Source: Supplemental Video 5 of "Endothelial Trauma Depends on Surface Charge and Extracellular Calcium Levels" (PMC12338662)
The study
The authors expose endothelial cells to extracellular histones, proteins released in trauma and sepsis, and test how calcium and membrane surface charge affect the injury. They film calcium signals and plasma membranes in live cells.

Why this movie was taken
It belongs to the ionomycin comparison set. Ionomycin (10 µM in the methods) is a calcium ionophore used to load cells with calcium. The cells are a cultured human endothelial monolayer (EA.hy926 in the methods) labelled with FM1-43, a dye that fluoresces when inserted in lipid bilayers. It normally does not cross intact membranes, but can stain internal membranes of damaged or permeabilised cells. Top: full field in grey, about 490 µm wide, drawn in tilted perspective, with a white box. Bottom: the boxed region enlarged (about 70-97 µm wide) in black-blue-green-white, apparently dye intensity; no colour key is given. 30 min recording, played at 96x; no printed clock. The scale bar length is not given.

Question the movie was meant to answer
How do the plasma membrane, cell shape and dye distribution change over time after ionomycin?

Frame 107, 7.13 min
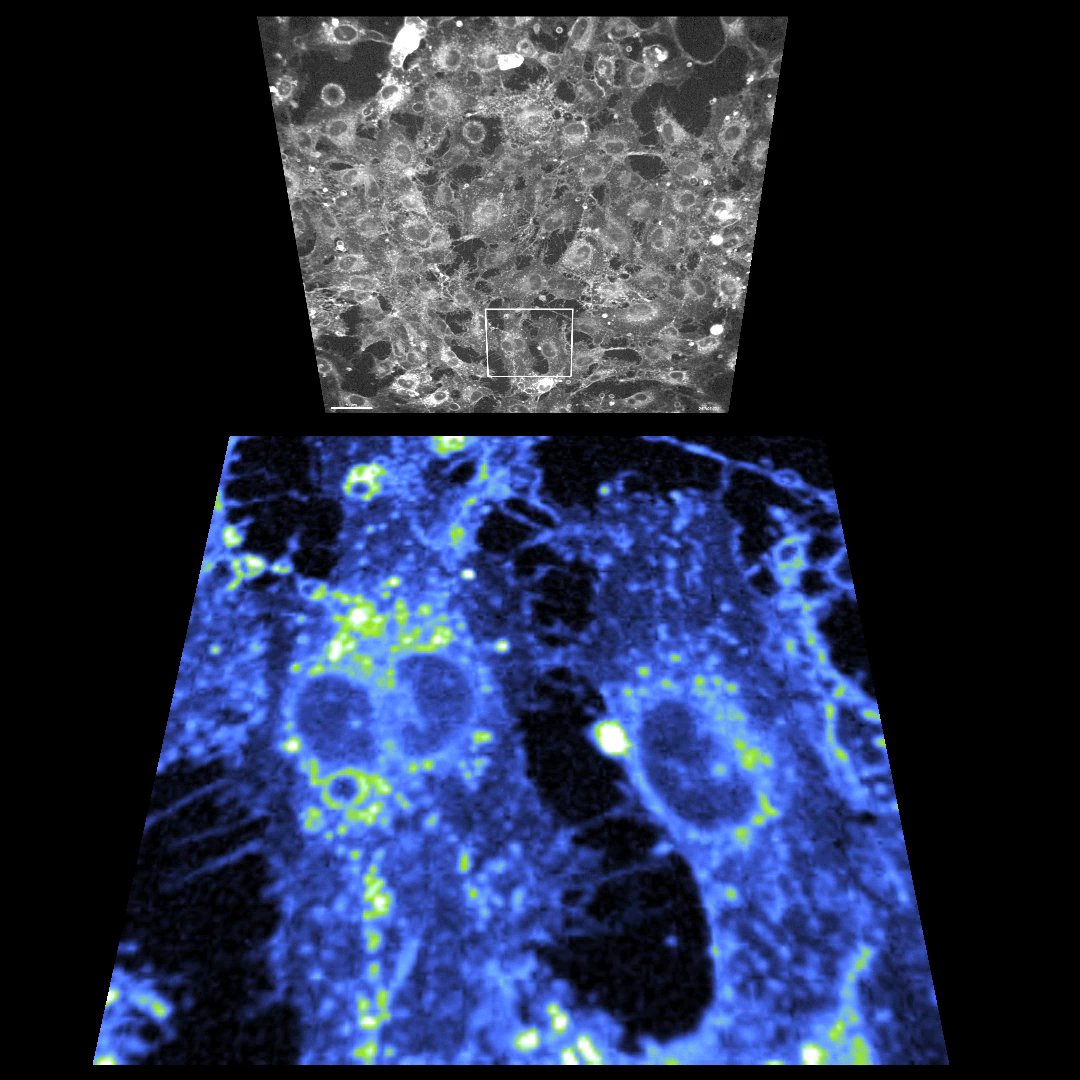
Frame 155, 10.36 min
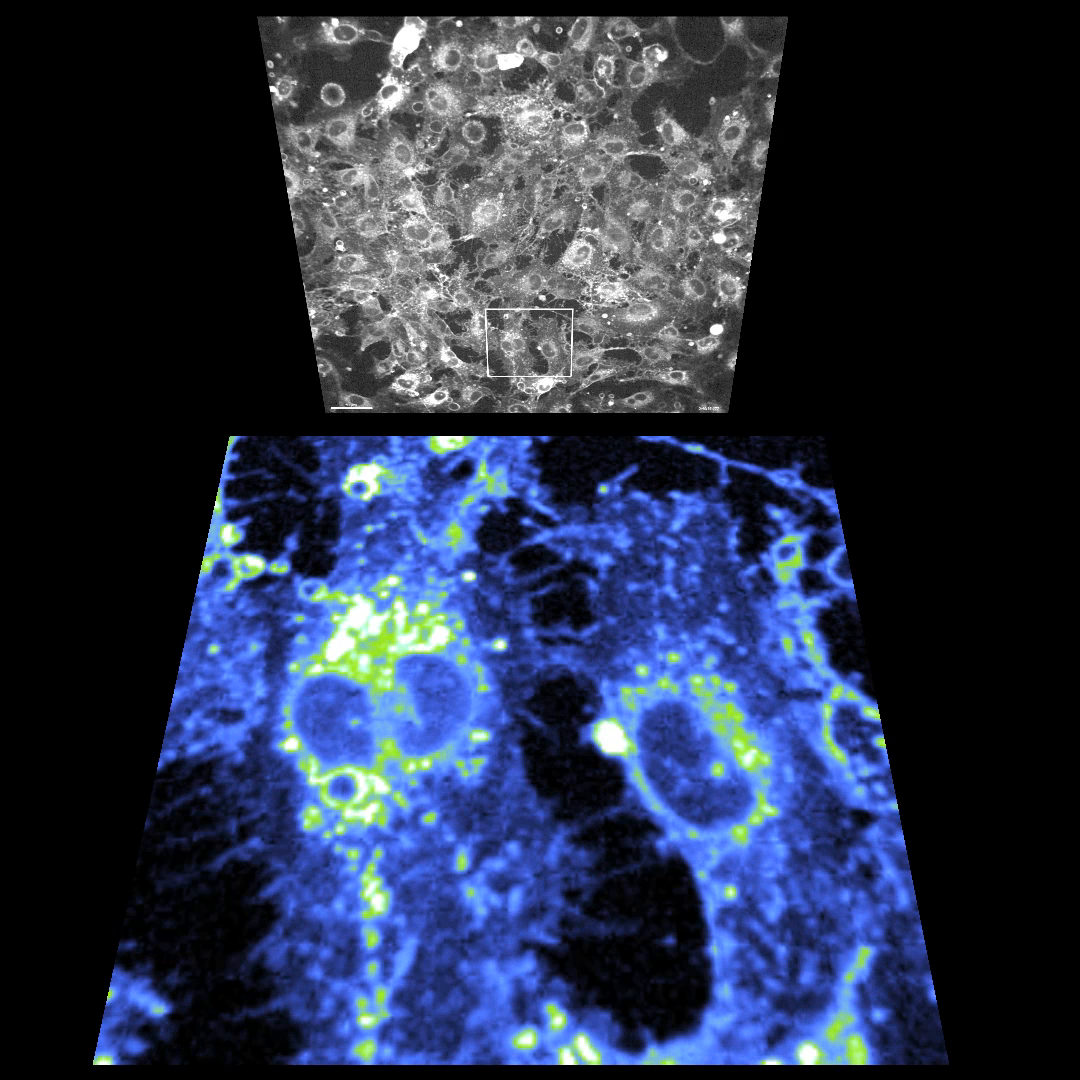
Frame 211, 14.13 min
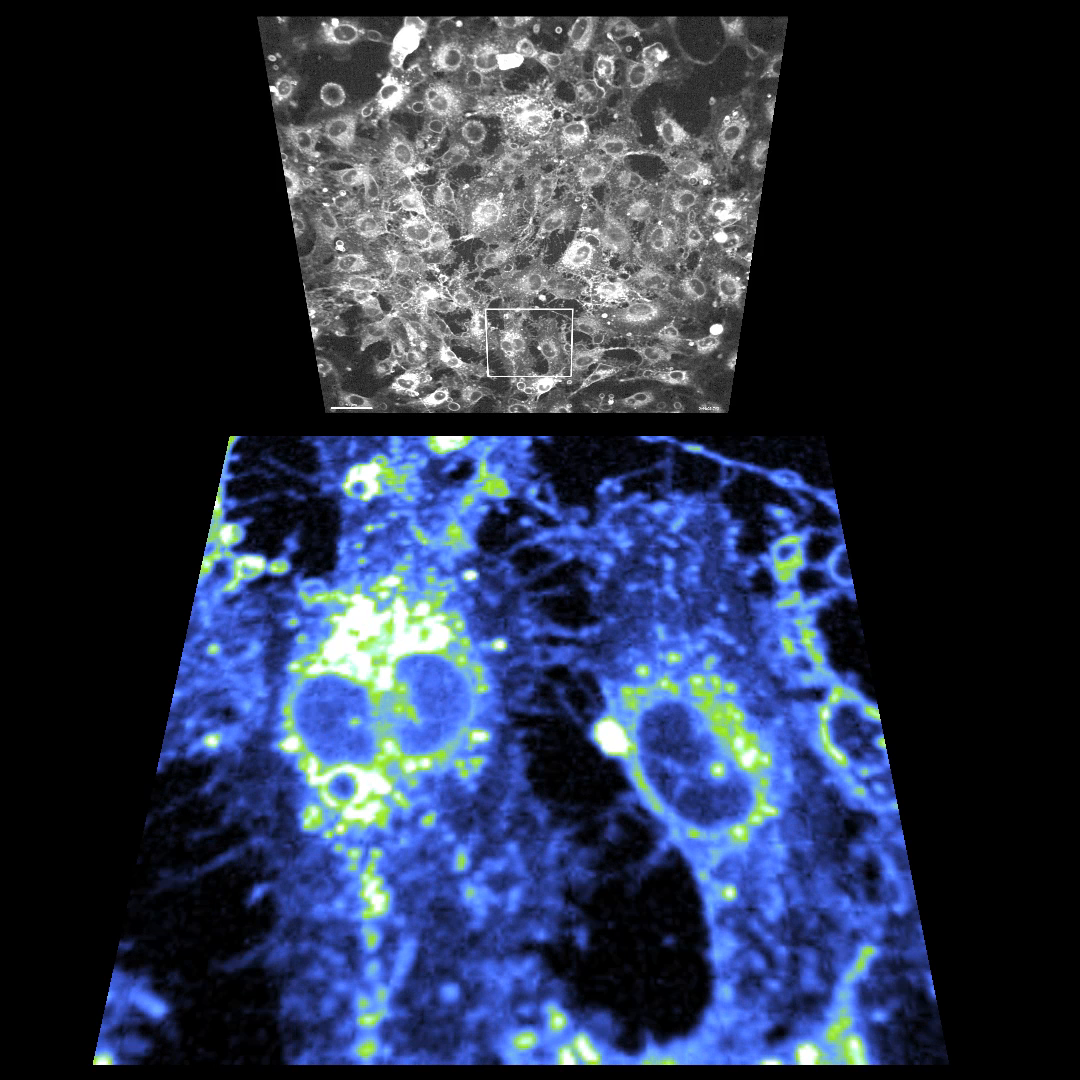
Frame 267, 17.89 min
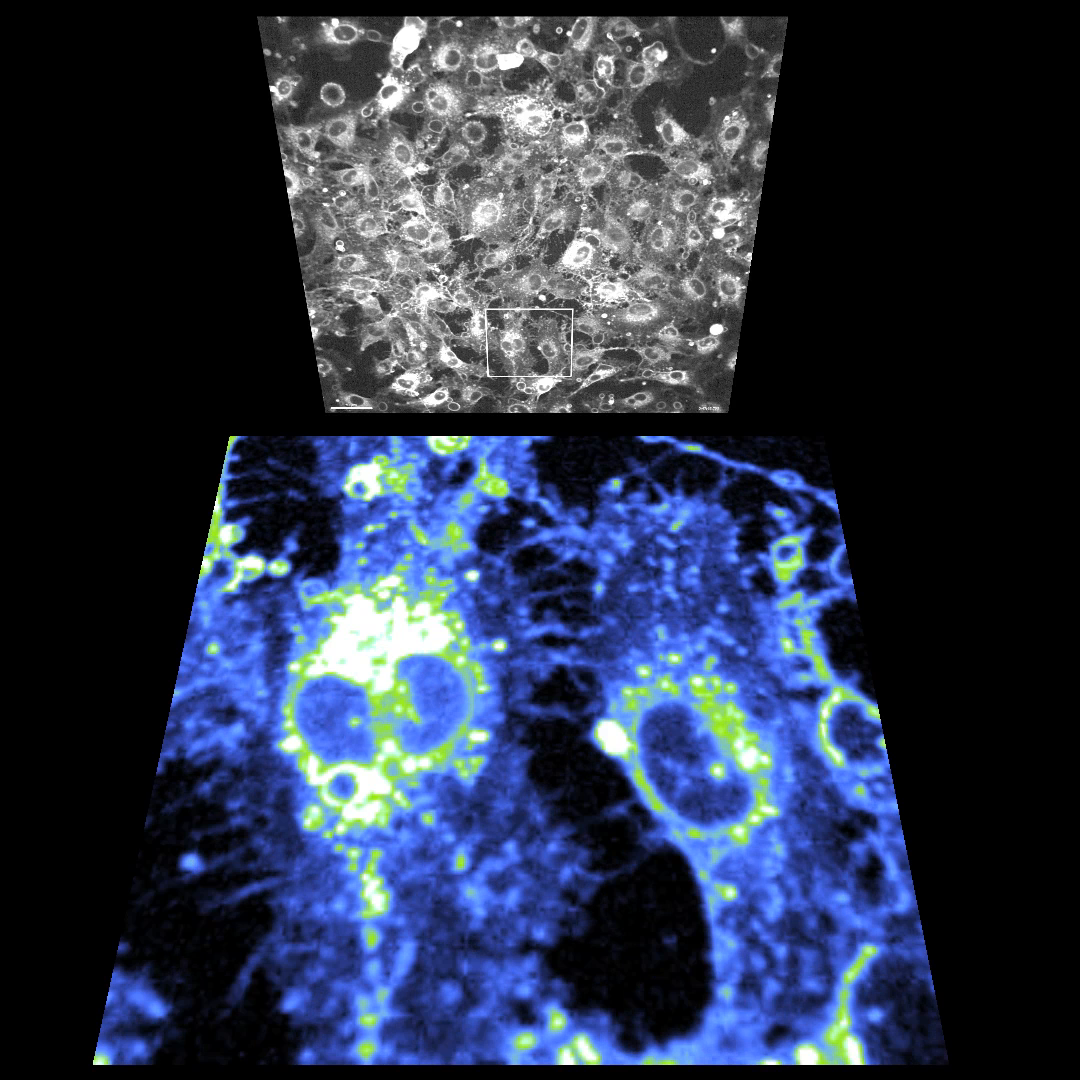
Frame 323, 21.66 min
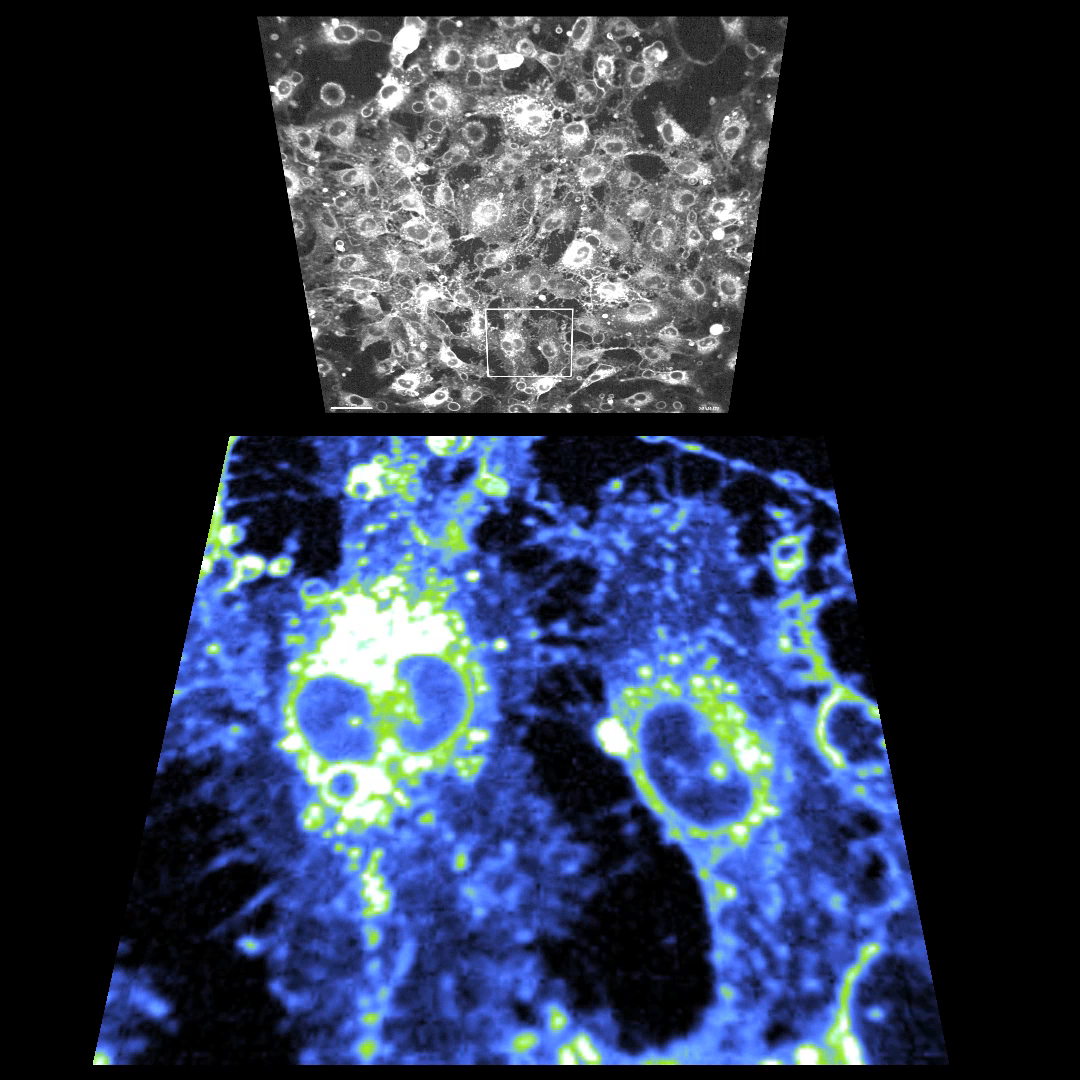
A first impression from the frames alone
Internal membranes brighten in place: organelles load dye without visibly travelling. Seen: many puncta around the paired nuclei, the vacuole, the spots at its flank and the beaded row keep recognisable positions from about 5 to 30 min while their FM1-43 signal rises several display steps. The dense cluster seems to fill mainly by existing spots brightening and merging; I see no stream of puncta arriving from the periphery. This weakens the earlier reading that endosomes converge on the juxtanuclear region. Known: strong calcium loads can stall motor-driven organelle movement and disturb the cytoskeleton. Inference: dye may reach fixed organelles through a slightly leaky or scrambled plasma membrane, or by transfer at membrane contacts, while trafficking is arrested. Frames seconds apart could hide fast small carriers, and saturation hides movement inside the cluster.

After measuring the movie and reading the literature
Inner membranes light up without visibly moving
In two cells filmed after a calcium-loading drug, most visible spots around the nuclei stayed put for about five minutes while dye built up on them, but the movie does not show how the dye got there or that vesicle traffic had stopped.

First, what cannot be said. No endocytosis block, organelle marker or untreated movie is available here, so how the dye arrives, and whether trafficking has stopped, is untested. The counts come from two cells of one recording.

What is seen is clear for about five minutes. In the cell with paired nuclei, the juxtanuclear cluster and the vacuole with its flank brighten strongly from about 6 min, while sampled gaps stay dark. The beaded row starts earlier, at 1-2 min; after frame 77 its region brightens, but individual bead points gain little.

Do spots stay put? Stage drift is only 2-3 px. After correction, between 5 and 10 min, 83% of 54 clear perinuclear spots and 96% of 26 spots in the second cell still have a spot within 3 px, against 6-9% by chance; a second pipeline gave 78% and 75%. Linked perinuclear tracks show no net inward movement. Against a complete reading, 16-25% of later spots have no predecessor, peripheral puncta dim, and cluster persistence falls to 41% by the end, where saturation and merging confound it.

Fast carriers could hide. My detector found free vesicles in a gap and strong injected spots, but missed all injected spots of amplitude 20 or less. Stationary receivers fed by small endocytic vesicles remain fully possible, and the periphery dims as the centre brightens.

A sharp rim appears late around both nuclei of the paired cell. If it is nuclear envelope, as I infer, dye has probably reached the cytosol or ER, in line with the paper's statement that FM1-43 stains internal membranes of permeabilised cells. The second cell does not show a new rim, so this is one cell of two.

Trafficking arrest is not supported by the comparison available. Displacement is no higher before the cluster brightens, and persistence in ionomycin regions overlaps that in one histone inset.

Video 6 agrees on persistence but is the same field; Video 12 agrees only weakly. The paper's Figures 2, 3 and 4 show the loading, with a flat vehicle trace, and its text reads it as endocytotic traffic; I found no spot tracking. Ionomycin is already known to scramble and expand the plasma membrane through TMEM16F, with massive endocytosis without that protein, so both routes have precedent. What is left is a modest caution about mechanism. The raw 1 frame/s data, with an endocytosis block and an ER marker, would decide it.

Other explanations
1. Endocytosis by small dim carriers feeding stationary endosomes (the source's reading). For: puncta brighten before the rim; carriers of amplitude 20 or less were invisible to my test; the lower periphery peaks near frame 110 (90) and drops to 73 while the centre rises; 16-25% of spots have no predecessor. Against: late rim in one cell; no visible stream. About 0.5 as main early route.
2. Trafficking arrest by calcium. For: low displacement. Against: it is as low or lower in frames 10-75 (1.4 against 2.0 px); ionomycin and histone persistence overlap; no untreated baseline. Cannot tell; 0.25.
3. Focus or stage shift. For: xy drift falls in the same 5-10 min window and the periphery dims as the centre brightens. Against: structure stays sharp, rises continue after drift stops, and the paper's vehicle trace is flat. z was not measured. 0.1 as main cause.
4. Display saturation alone. Rejected for brightening, since unsaturated spots and nuclei rise; it does cause apparent merging.

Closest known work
Nearest: PMC12338662 (source, opened): same recording; reports internal loading and reads it as endocytotic traffic. Left as new: only the measured positional stability of spots in two cells, and a late nuclear rim in one.
PMC6345885 (opened at passages): ionomycin in Jurkat cells expands the plasma membrane with PS exposure via TMEM16F; FM4-64 binding rises and is reversible (not internalised) after a 20 s exposure; without TMEM16F, massive endocytosis. Same ionophore and dye family; different cell and time scale, no slow organelle loading in the passages read.
PMC13696883 (opened at passages): ionomycin scrambling alters passive entry of hydrophobic probes without PI or dextran leak; for DCF entry fell. No FM dye in the passages returned.
PMC11245118 (opened at passages): INF2 actin alters endosome and lysosome motility; no ionomycin passage found.
Abstracts only: PMC1779769 (FM1-43 permeates mechanosensitive channels); PMC6538584 (vesicular traffic toward nucleus and ER); PMC5140269 (calcium actin reset).

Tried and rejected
A chained centroid tracker wandered on dim spots (median 7.3 px by frame 447, radial -1.22+/-0.53 px) and was replaced by gated linking and nearest-spot persistence with a shifted chance level. The first mover script gave no output and was rewritten. No perinuclear inward wave was found, but the lower periphery rises earlier, at 6-7 min, than the centre at about 9. Small inward track drift in periphery and lamella (-0.5 to -1.1 px) is of the size of uncorrected stage drift. Video 7 as a non-loading control was rejected because its cell loads. Late rim as a general effect was rejected: the second cell does not show it.

